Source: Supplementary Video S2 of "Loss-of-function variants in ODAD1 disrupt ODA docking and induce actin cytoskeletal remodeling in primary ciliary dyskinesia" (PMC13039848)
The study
The authors study patients with primary ciliary dyskinesia, an inherited disorder of motile cilia, who carry variants in ODAD1. This gene encodes a part of the complex that docks outer dynein arms, the motors for ciliary beating, onto the ciliary axoneme. They examine patient nasal cells, air-liquid interface cultures and organoids.

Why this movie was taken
It belongs to a set of high-speed recordings of freshly collected nasal epithelial cells from a control (Video S1) and patients (S2-S9). PCD-1 is a 13-year-old girl homozygous for the ODAD1 insertion c.705_706insGCAG. Cells were brushed or swabbed from the nose, suspended in M199 medium and filmed within 3 h at 37 °C. Single panel, transmitted light (DIC), no stain or fluorescent marker, so grey levels carry no molecular information. Mucus and debris may be present. The methods give 255 frames per second and a 60x objective; the printed label appears to read 100x. Playback rate and any frame skipping are not stated; no clock or scale bar is visible.

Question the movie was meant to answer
Do the cilia on this patient's nasal cells move, and if so, how fast, how far and with how much coordination?

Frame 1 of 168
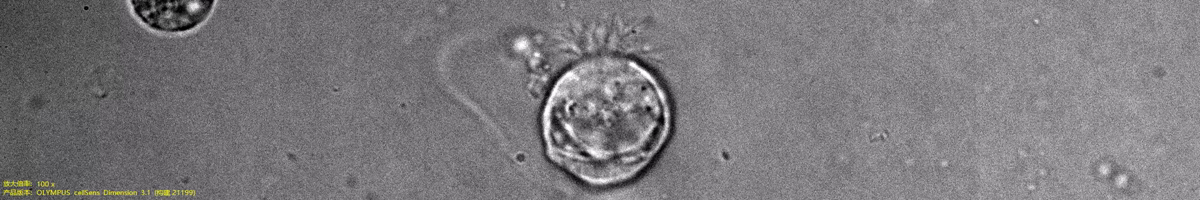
A single multiciliated cell, brushed loose from the nasal lining, still carries its tuft of motile cilia on what was its airway-facing (apical) surface. Without neighbours or basement membrane it has rounded up. The large, curved-edged body filling much of its interior is probably the nucleus, with granular cytoplasm around it.

Each motile cilium normally holds nine doublet microtubules around a central pair. Dynein arms slide the doublets against one another, and the axoneme converts this sliding into bending. Outer arms supply much of the power and set the beat frequency, while inner arms mainly shape the bend. ODAD1 belongs to the complex that fixes outer arms to the doublets. This girl's homozygous four-base insertion shifts the reading frame, so her cilia probably lack most outer arms. The recording tests how much beating remains, perhaps driven by inner arms.

The cell has built and kept a full-looking tuft, so the defect has not prevented ciliogenesis here. The cilia fan out in differing directions instead of leaning together, but one frame cannot separate stillness from a caught beat, and rounding alone could splay them. Blebs or mucus cling beside the tuft; the long, curved thread nearby is of uncertain origin, possibly mucus.

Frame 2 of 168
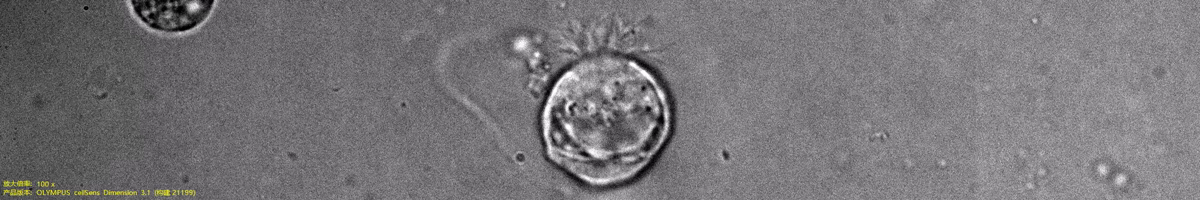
The tuft makes no resolvable stroke over this interval. The cilia keep the same splayed arrangement, and neither the cell body nor the blebs beside the tuft are visibly pulled or rocked.

This is only weak evidence of immotility. If these are consecutive frames at 255 per second, about 4 ms has passed. In healthy nasal cells near body temperature, a beat at roughly 10 Hz lasts about 100 ms, so even a normal cilium would complete only a few percent of its cycle. A tip in a fast effective stroke could still travel around a micrometre in that time, and no cilium here shows such a sweep. That fits outer-arm loss, but cilia in a slow recovery stroke or pausing between beats would look much the same. If the tuft holds this pattern over many more frames, stalled axonemes become the better explanation; slow bending would instead suggest residual inner-arm activity.

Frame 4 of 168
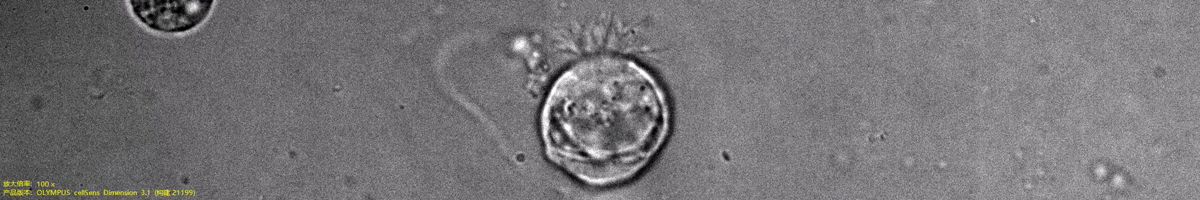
The tuft still produces no resolvable stroke: the cilia stay splayed in the same pattern, with no shaft swinging through its neighbours and no bend travelling from base to tip. The granules and cell edge shift sideways together very slightly, without rotation or deformation. The rounded cell farther off, which shows no cilia in view, shifts the same way by about the same amount, so the whole preparation is probably moving; ciliary thrust is not needed to explain it.

If the frames are consecutive at 255 per second, about 12 ms have now passed since the first frame, or roughly a tenth of a normal 10 Hz beat. That is a sizeable part of a healthy effective stroke, which usually takes only a few tens of milliseconds, so vigorous power strokes become less likely here. The stillness fits axonemes that have lost most of their outer-arm force, but a slow recovery stroke, a pause or a small-amplitude flicker remains possible. At least a full normal beat period is needed to separate them.

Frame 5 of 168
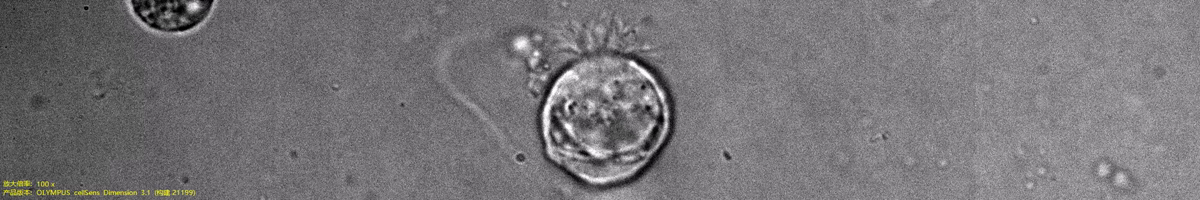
The system did not visibly change: the cilia hold the same splayed arrangement, and no stroke or travelling bend can be resolved. The granules, the border of the probable nucleus and the plasma membrane on the side away from the tuft keep their spacing. They shift together by a barely detectable amount, with no rotation or deformation, so this is more likely drift or vibration than a reaction to ciliary force.

In other preparations, a loose cell with vigorously beating cilia often rocks or spins, because each stroke pushes fluid one way and the cell the other. The lack of recoil fits weak or absent thrust, but it is not decisive: the cell may be stuck to the glass, and only about 16 ms has passed since the first frame if these are consecutive at 255 per second. Outer-arm loss remains a reasonable explanation for the quiet tuft, while a pause or a slow phase of the beat is still possible.

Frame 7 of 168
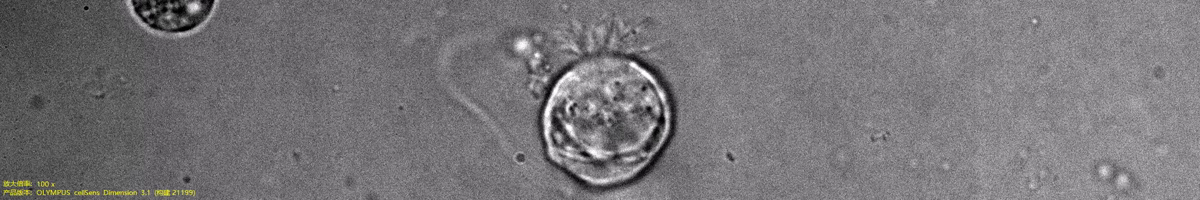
The tuft remains quiet: its cilia keep the same splayed arrangement, and no stroke or travelling bend can be resolved. The cell shifts slightly sideways and then returns, its granules and membrane keeping their spacing. The rounded neighbouring cell makes much the same small excursion, so vibration of the whole preparation explains it better than recoil from a ciliary beat.

If these are consecutive frames at 255 per second, about 24 ms have passed since the first, nearly a quarter of a normal 10 Hz cycle. A healthy cilium could complete much of its effective stroke in that time, so a tuft full of vigorously beating cilia is becoming harder to reconcile with this stillness. Probably too few outer arms are docked to drive a large bend, although the movie cannot show the arms themselves. Slow inner-arm-driven bending, a very small flicker or a pause could still escape notice.

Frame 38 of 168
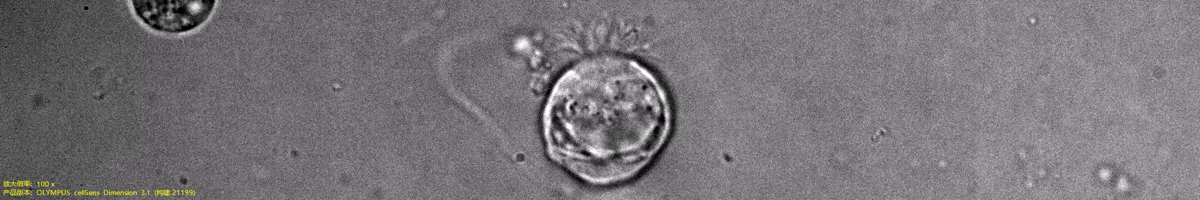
One structure in the tuft has begun to move, while nearly all the other cilia stay still. At the edge of the tuft farthest from the blebs, a thin shaft anchored near the cell surface, probably one cilium or a small bundle, lifts away from the plasma membrane toward the rest of the tuft over the last few frames. Its outer part moves only about 0.5 µm if the cell is roughly 16 µm across. The cell and the neighbouring shafts do not make this movement, so it is not the shared vibration. It made a smaller lift and return near frame 12.

If the frames are consecutive at 255 per second, about 145 ms has passed since the start, longer than one healthy 10 Hz cycle, and no effective stroke has crossed the tuft. That strengthens the case that most axonemes are stalled, probably because too few outer arms are docked. The twitching shaft may be bending weakly on its inner arms, but a loose or damaged shaft nudged by the fluid could look similar.

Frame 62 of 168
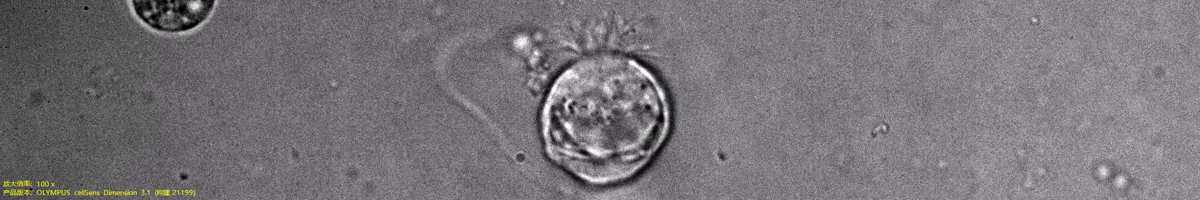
The shaft at the tuft's edge drops back and then lifts again, so its twitch repeats. Just after the last view it falls toward the cell surface within about 25 ms, if the frames are consecutive at 255 per second. Its outer part swings about 1 µm if the cell is about 16 µm wide. It stays low for some 10 frames, rises to a second peak near frame 59 and is falling again by frame 62. It fades during the second lift, probably because it also tilts out of focus.

The rest of the tuft keeps the same splayed fan through what would be more than two healthy 10 Hz cycles, with no stroke passing from this shaft to its neighbours. A swing this large is more than heat should give a stiff, intact axoneme, so a little force from remaining inner arms is probable, though a broken or weakened shaft cannot be ruled out.

The cell's small jitter leaves its granules in place relative to one another. One cycle would last about 20 ms, faster than nasal ciliary beating, which supports vibration.

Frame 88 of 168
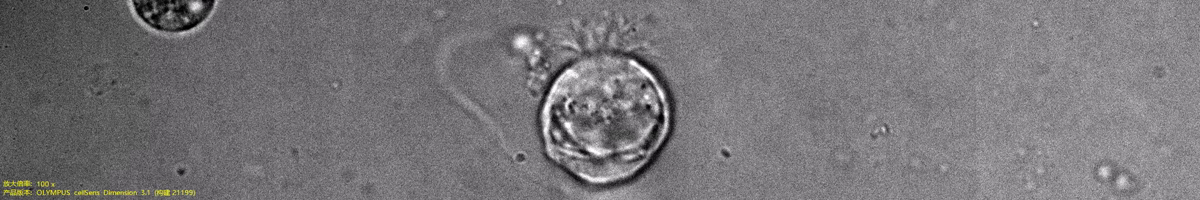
The edge shaft makes its largest swing so far, while the rest of the tuft remains without a stroke. It lies low until about frame 78, then lifts steadily over some ten frames, roughly 40 ms if the frames are consecutive at 255 per second, and reaches its peak at this view. Its outer part travels about 1 µm, taking the cell as about 16 µm wide. The lifts at frames 38, 59 and 88 come at uneven intervals, so this looks more like intermittent twitching than a steady beat.

Even this swing does not recruit neighbouring cilia, whose shafts shift by no more than about a quarter of a micrometre. About 340 ms has passed in all, more than three healthy 10 Hz cycles. Most axonemes therefore seem to lack the force to bend, as expected if few outer arms are docked, while one may still bend weakly, probably on its inner arms.

The free particles make small shifts in differing directions, as in Brownian motion, so neither the still cilia nor the single twitching shaft visibly drives a current.

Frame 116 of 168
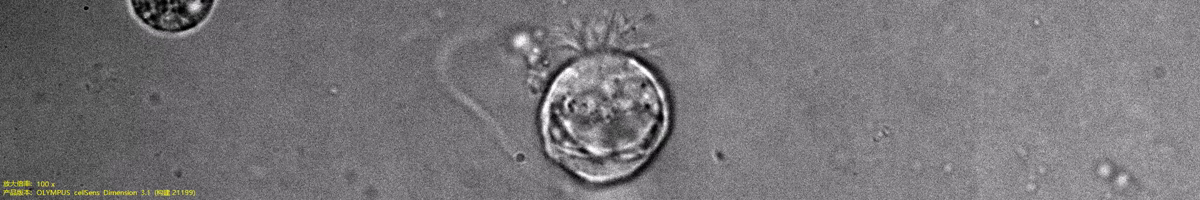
The edge shaft falls back within about ten frames of its largest lift, makes one smaller lift near frame 111 and is settling again by this view. These swings are shrinking and remain confined to that shaft. If the frames are consecutive at 255 per second, the successive lifts have come roughly 80-115 ms apart, close to a normal beat period, but they vary in size and leave pauses, so the record is too short to call this a rhythm. Weak, unreliable bending by remaining inner arms is a plausible cause.

The rest of the splayed fan still makes no stroke after about 450 ms, more than four healthy 10 Hz cycles. A small elongated particle beside the cell has moved by about two-thirds of a micrometre, if the cell is about 16 µm across, which is plausible for Brownian motion. The cell has neither turned nor deformed, but it has crept about 0.4 µm in the direction of its tuft since the start, carrying its blebs, while the neighbouring cell has not. Slow settling or fluid drift could explain this; with nearly all cilia still, propulsion is unlikely.

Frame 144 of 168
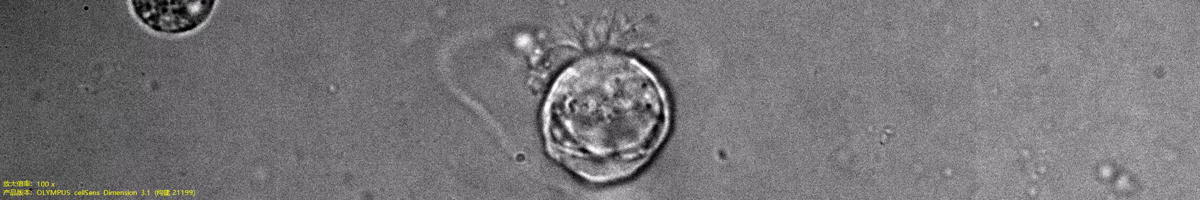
The edge shaft has become nearly quiet, and the other cilia still show no beat, through what would now be more than five healthy 10 Hz cycles, about 560 ms in all if the frames are consecutive at 255 per second. The shaft eases back toward the cell surface and makes only a slight lift near this view. The tuft keeps its splayed fan, and the shared jitter carries cell and cilia together.

Low ATP or cell damage would also stop cilia, and this detached, rounded cell has blebs beside its tuft. Its plasma membrane outline remains smooth and continuous, and its granules hold their relative positions over about 110 ms, which mildly argues against gross damage. The earlier twitches are a second hint: if dyneins drove them, the cell was not wholly without ATP. A cell running down could also show a few last twitches, so the hint is weak. Loss of outer arms remains the favoured explanation given her genotype, but only similarly quiet cilia on other viable cells would make it secure. Nearby particles still show only small shifts, with no sign of a sustained ciliary current.

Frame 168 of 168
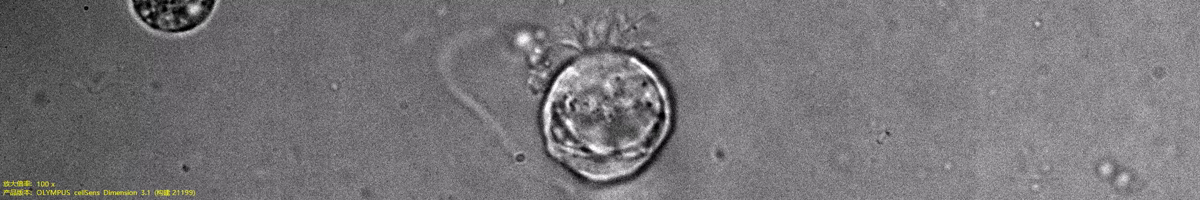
The cilia end the recording without a coordinated beat, and the edge shaft that twitched earlier now rests near its starting position. The strongest shaking of the record falls in this interval, swinging the cell about half a micrometre each way, but the neighbouring cell swings with it, so it is vibration. If the frames are consecutive at 255 per second, about 94 ms has passed since the last view and about 650 ms in all, more than six healthy 10 Hz cycles.

For nearly every cilium in view, then, no beat can be measured. One shaft gave a few irregular lifts of up to about a micrometre that neither spread to its neighbours nor visibly moved fluid. This fits other ODAD1 patients, whose cilia were mostly immotile with a few showing stiff, dyskinetic movement (PMC8835943).

The simplest reading is that the cell assembles cilia but, with the docking complex disrupted, probably attaches too few outer arms for its inner arms to sustain bending. In an airway, such cilia would fail to clear mucus. One loose cell cannot exclude injury or low ATP; her other cells and direct imaging of the arms are needed.

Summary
Airway cilia bend when dynein arms slide doublet microtubules against one another. Outer arms supply much of the power, and ODAD1 belongs to the complex that docks them. This girl's frameshift probably removes most outer arms, although DIC cannot show the arms themselves. Her cell has nevertheless built a tuft, so ciliogenesis proceeded.

Over 168 frames, about 650 ms if consecutive at 255 per second, nearly all the cilia made no resolvable stroke: once shared motion is removed, most shafts wander by no more than about a quarter of a micrometre. One shaft at the edge of the tuft, probably a cilium or small bundle, is the exception. It lifted and fell irregularly, with peaks near frames 38, 59, 88 and 111, swinging up to about 1.5 µm between its extremes, then quietened. The swings did not spread.

The kymograph crosses the cell's side opposite the tuft, so it reports body movement, not beating. The cell shares a fast jitter with its neighbour, about 20 ms per cycle early and about 25 ms in the strong shaking of frames 145-160; this is vibration. The cell also crept about 0.5 µm in the direction of its tuft, which its neighbour did not do; settling or fluid drift is the likeliest cause. Free particles showed no sustained common current.

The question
The movie answers the question largely for this cell: there is no coordinated beat. For nearly all cilia the frequency is effectively zero and the amplitude below resolution, so coordination among them cannot be measured. The one moving shaft shows irregular, uncoordinated twitches (frames 33-46, 57-62, 78-97 and 107-115).

The control recording (Video S1) gives a contrast: cilia on one small cell sweep every 41 or so frames of the file, about 6 Hz at 255 per second, so about four such beats would fit into this movie. Her cultured epithelium (Video S11) also shows no beat, whereas the control culture (Video S10) beats across the field. That makes injury to this single cell a less likely full explanation. Other ODAD1 patients also had mostly immotile cilia with a few stiff, dyskinetic ones (PMC8835943).

The unstated playback rate makes all times conditional. A bend lasting a second or more could be missed, and one detached cell cannot represent all her nasal cells or exclude low ATP.

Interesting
1. One edge shaft twitches while its neighbours are still. The movement is clear; its cause is not. Inner arms may bend a single axoneme now and then, or a weakened or partly detached shaft may be pushed about by the fluid, as the loosely attached blebs are. The lifts came 21-29 frames apart, but four lifts are too few to establish a rhythm. Recordings of several seconds, with and without ATP in permeabilised cells, would separate these.

2. The cilia look short beside this cell, about a third of its diameter, but are probably near normal length. The printed 100x and the scale bars on related recordings suggest a cell about 16 µm across and cilia about 5-6 µm long, against 6.9 µm for detached airway cilia of nonsmokers (PMC2790614); tilt would shorten them in view. The calibration is inferred. Acetylated tubulin staining of patient and control cultures would give lengths.

3. The cilia splay in differing directions. In other ciliated tissues, beating and flow help align basal bodies, so immotile cilia might stay poorly aligned. The splay itself is clear, but this cause is a guess because rounding could produce it. Basal-foot orientation in intact epithelium, by electron microscopy, would test it.

